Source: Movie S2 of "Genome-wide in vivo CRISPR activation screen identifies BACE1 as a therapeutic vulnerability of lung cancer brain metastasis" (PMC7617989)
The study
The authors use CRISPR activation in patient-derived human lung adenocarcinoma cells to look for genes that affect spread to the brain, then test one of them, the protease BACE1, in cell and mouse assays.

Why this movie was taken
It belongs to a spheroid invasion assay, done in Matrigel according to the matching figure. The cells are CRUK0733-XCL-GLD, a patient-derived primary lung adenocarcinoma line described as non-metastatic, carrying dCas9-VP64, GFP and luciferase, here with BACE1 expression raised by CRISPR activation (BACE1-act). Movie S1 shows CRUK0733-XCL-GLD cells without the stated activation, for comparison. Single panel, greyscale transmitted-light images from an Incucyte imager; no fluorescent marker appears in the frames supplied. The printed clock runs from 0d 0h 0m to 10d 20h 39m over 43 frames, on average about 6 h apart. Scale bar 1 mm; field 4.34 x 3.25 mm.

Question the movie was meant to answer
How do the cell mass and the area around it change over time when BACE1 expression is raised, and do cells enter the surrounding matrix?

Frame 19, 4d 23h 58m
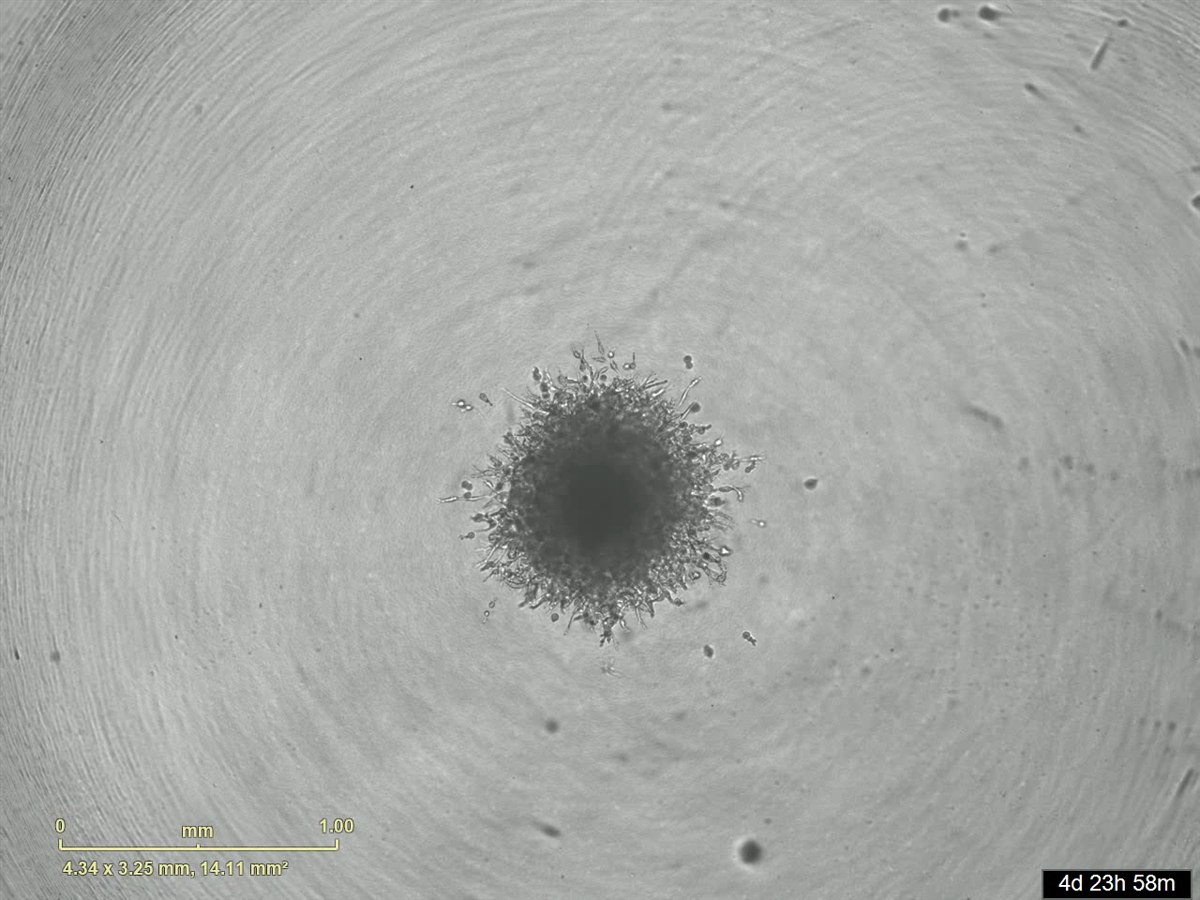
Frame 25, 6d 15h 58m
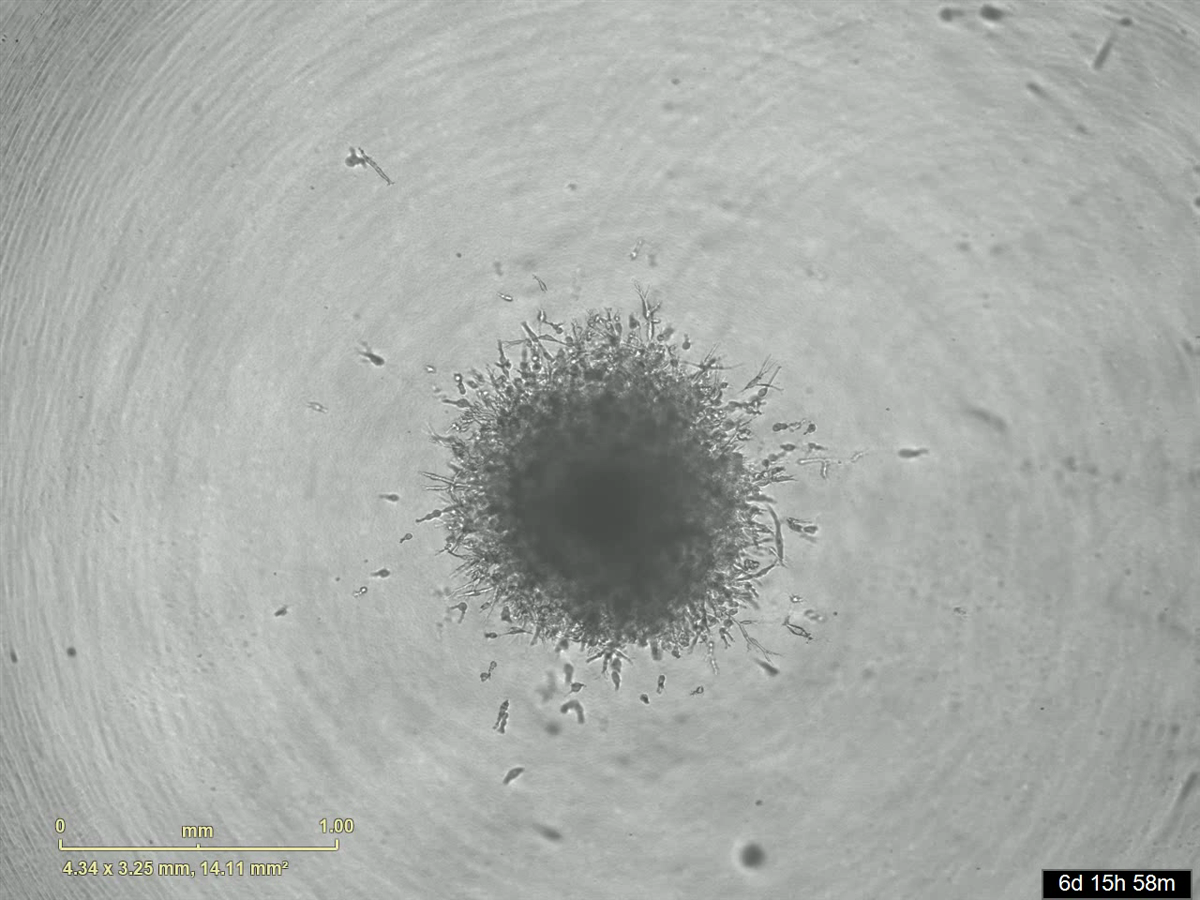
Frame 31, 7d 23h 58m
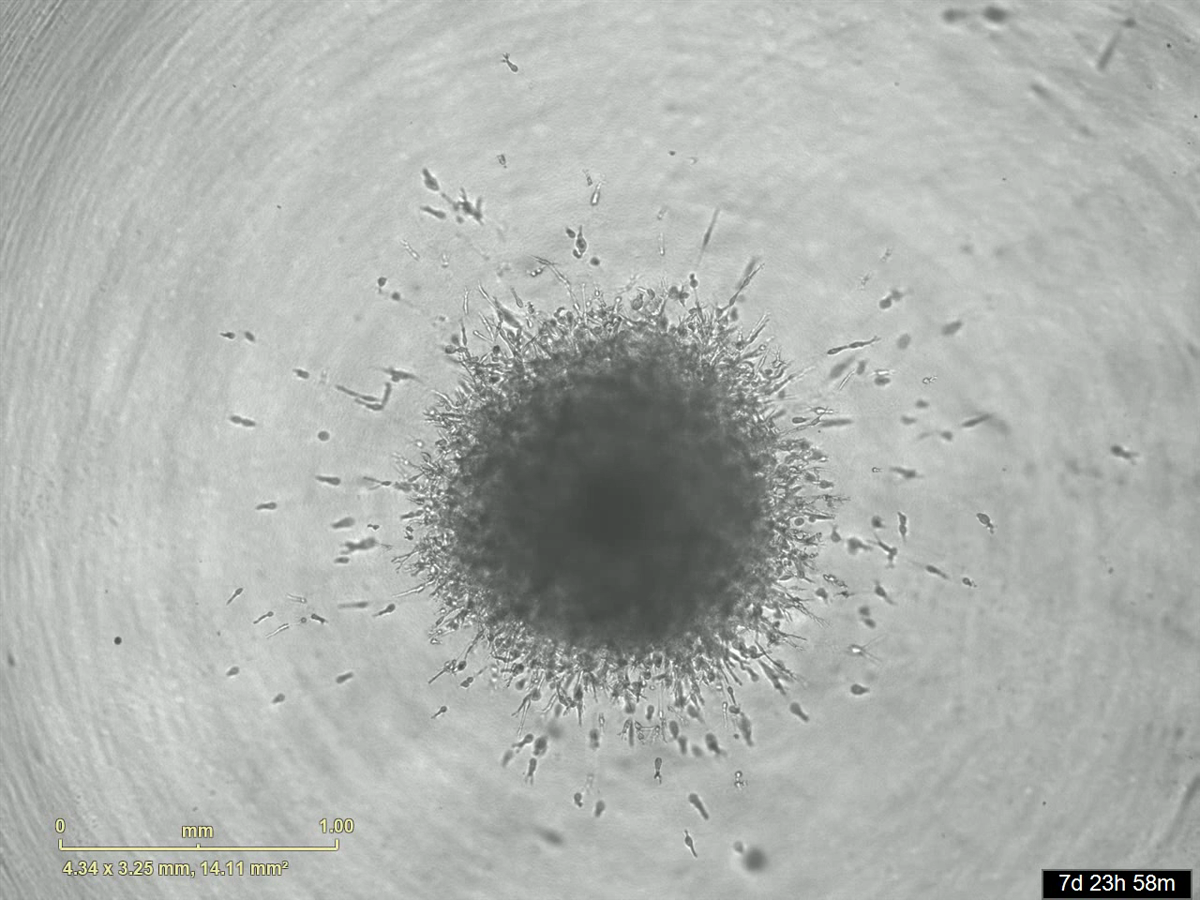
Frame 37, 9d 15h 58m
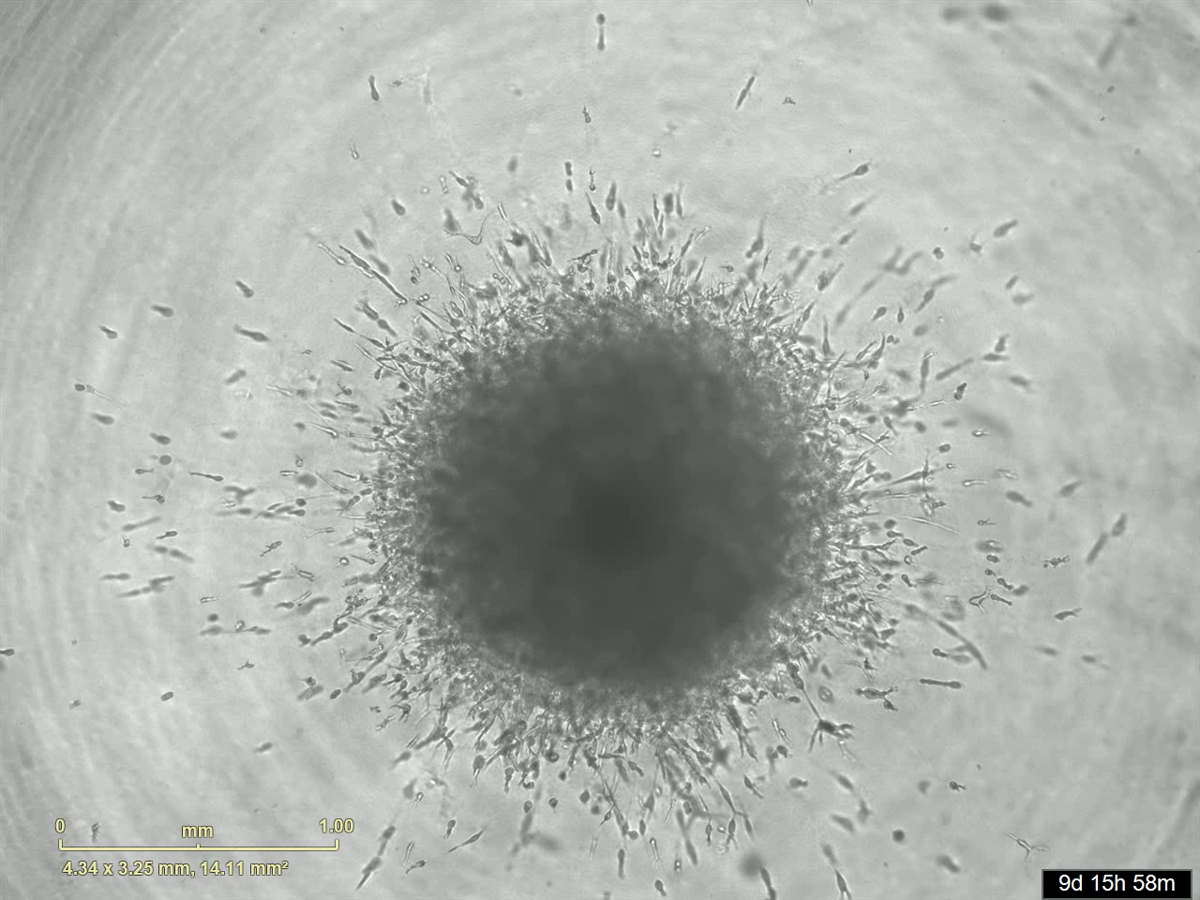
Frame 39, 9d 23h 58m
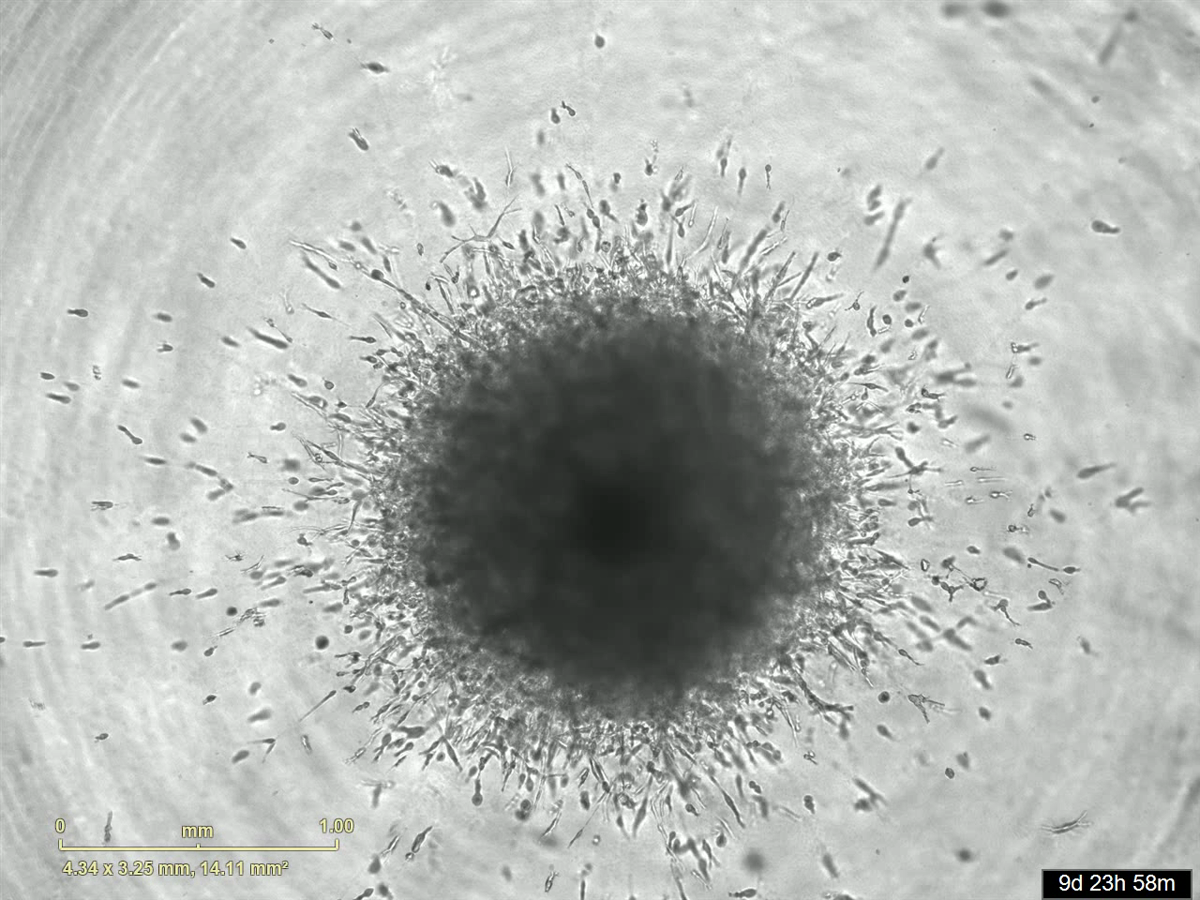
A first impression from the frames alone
Far-travelled pioneers appear to turn back toward the spheroid while other cells stream out. Seen: at 6d 16h a branched cell or pair lies about 1.5 mm from the spheroid centre. Objects that could be its successors lie about 1.25 mm out at 7d 16h and about 1.1 mm out at 8d 16h, the front meanwhile having advanced. At 8d 8h a long radial string points from this site toward the spheroid. The notes describe this site only as a pair that gave way to a loose group; they report a return for a different cell beside the right rim. Two apparent inward movements on different sides would make reversal more than an accident. Inference: pioneers may be drawn back by attraction to outgoing cells, tension in the gel, a short-range signal from the mass, or loss of an outward gradient. The rival reading is replacement: pioneers leave or lose focus and new outgoing cells occupy the site. Identity is not secure at 3 to 16 h spacing in the frames shown.

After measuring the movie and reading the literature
Specks drift inward as tumour cells invade
One of two far-travelled lung cancer cells does turn back, but loose cells step in and out about equally often and nearly all moving specks in the gel also drift inward (26 of 28 here, 13 of 13 in the control), so a special homing signal is not needed; what drives the drift was not tested.

First, what could not be tested: there is no cell-free well, no block of contractility and no tracer beads, so the cause of the inward drift described below is inferred. The best available substitute, the period before gel was added, gave noisy tracks in the main movie and only weak support in the control.

The first reader suspected that pioneer cells far from the BACE1-activated spheroid turn back while others stream out. For the upper-left pair, one of two did. Cell B travelled out to about 1.7 mm, met cell A at 6d 16h, and was 1.32 mm out five hours later, a step of about 50 um/h. If the two identities are swapped, one cell still moved inward. Cell A stayed near 1.5 mm until 7d 8h, a frame missing from the first reader's sheets. After that new cells enter the site and identity is lost, so the later "return" and the radial string cannot be read as the same cells.

Small specks also move. Away from the left plate edge, 26 of 28 moving specks in this movie and 13 of 13 in control S1 went inward, at about 3 um/h, nearly straight toward the spheroid and faster closer in and later. In S1 a large inert object is carried to the rim. Many other marks did not move, and plate dust cannot be told from still gel specks. At the left edge, features shift the other way with the plate image, and an early, looser tracking run was mixed. Pulling of the soft gel by the spheroid is the likeliest cause; settling in the U-shaped well is not excluded.

Drift of this size fits the one cell beside the right rim, about 10 um/h against 11 predicted by extrapolation. It is too slow for cell B, whose step beats all 390 speck steps. Turning is nevertheless common: loose cells stepped inward 19 of 36 times here and 31 of 61 in S1, and less often once drift is removed. That sample favours slow, isolated cells. It gives no sign of a general pull on pioneers, though B's turn at contact is left unexplained.

The source paper shows stills and invaded area for this assay, and nothing on reversal or gel motion in the text, figures and supplement opened. Inward motion of matrix granules at 2.9 um/h is already published for a similar assay (PMC13768457), and near-equal inward and outward steps of some escaping cells are too (PMC12369984). What remains new is small: the same drift in a lung line, and one pioneer that outran it.

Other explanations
1. Passive gel drift alone returns the pioneers. For: 39 of 41 moving specks go inward. Against: drift takes A to 1.25 and B to 1.27 mm by f33, observed 1.09; B's step of -50 um/h exceeds every speck step of 390 (fastest -15). As sole cause 0.10; as contributor likely. The right-rim cell (1 cell) fits drift alone.

2. Replacement or focus loss alone. For: new cells crowd the site from f29, so the f29-33 part may be this. Against: through f28 two cells persist and one moves inward under either identity assignment. 0.15.

3. Attraction to outgoing cells, short-range cue, lost gradient. For: B's turn coincides with contact. Against: 1 event; no net inward bias of loose cells after drift removal. 0.10. Untested directly.

Rival for the specks: sliding or settling in the U-bottom well. Against: fitted speed rises toward the centre and over days. For or neutral: the main-movie convergence point misses the spheroid by about 55 px, more than its bootstrap SD of 14 and 8 px, and in S1 spheroid and ring centres nearly coincide, so geometry does not decide it; pre-gel control inconclusive. Not excluded. Stage drift is excluded by static plate marks.

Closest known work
Nearest: PMC13768457 (opened, passages). MDA-MB-231 spheroids in basement-membrane extract on ULA plates; matrix granules move toward the spheroid beyond 500 um, mean 2.9 um/h with invasion matrix, 47.1 without (n=29). Same: assay class, inward landmarks, speed (here medians 3.3 and 3.0). Left as new: seen in a patient-derived lung line, over 5 days, and one detached pioneer turning faster than the drift.

PMC7192581 (opened, passages): beads in collagen move toward glioma and breast spheroids. Differs: collagen, about 24 h.

PMC11069407 (opened, passages): far-field collagen drawn toward glioblastoma spheroids before migration.

PMC12369984 (opened, passages): MDA-MB-231 cells leaving spheroids move as a random walk; blebbing cells step out and in nearly equally. Makes inward steps ordinary. Differs: collagen, 15-min sampling.

PMC7854660, PMC4896628: titles and openings only.

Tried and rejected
Rim tracking (too dense). Left plate edge, x<200, excluded: tracks there shift left together. One automatic speck follow jumped to cells after about f27, discarded. First convergence fit replaced by a stricter one, still off by about 55 px in the main movie. Step test rerun after a script error. First pre-gel test (7 and 11 tracks, median 0 px, 1 of 7 moved inward 21 px in main) was too small; the larger one was inconclusive in the main movie, so the earlier pre-gel argument is withdrawn. Claim that no mover goes outward withdrawn: 2 of 28 did. No BACE1 effect on drift is claimed: one well each, similar speeds.

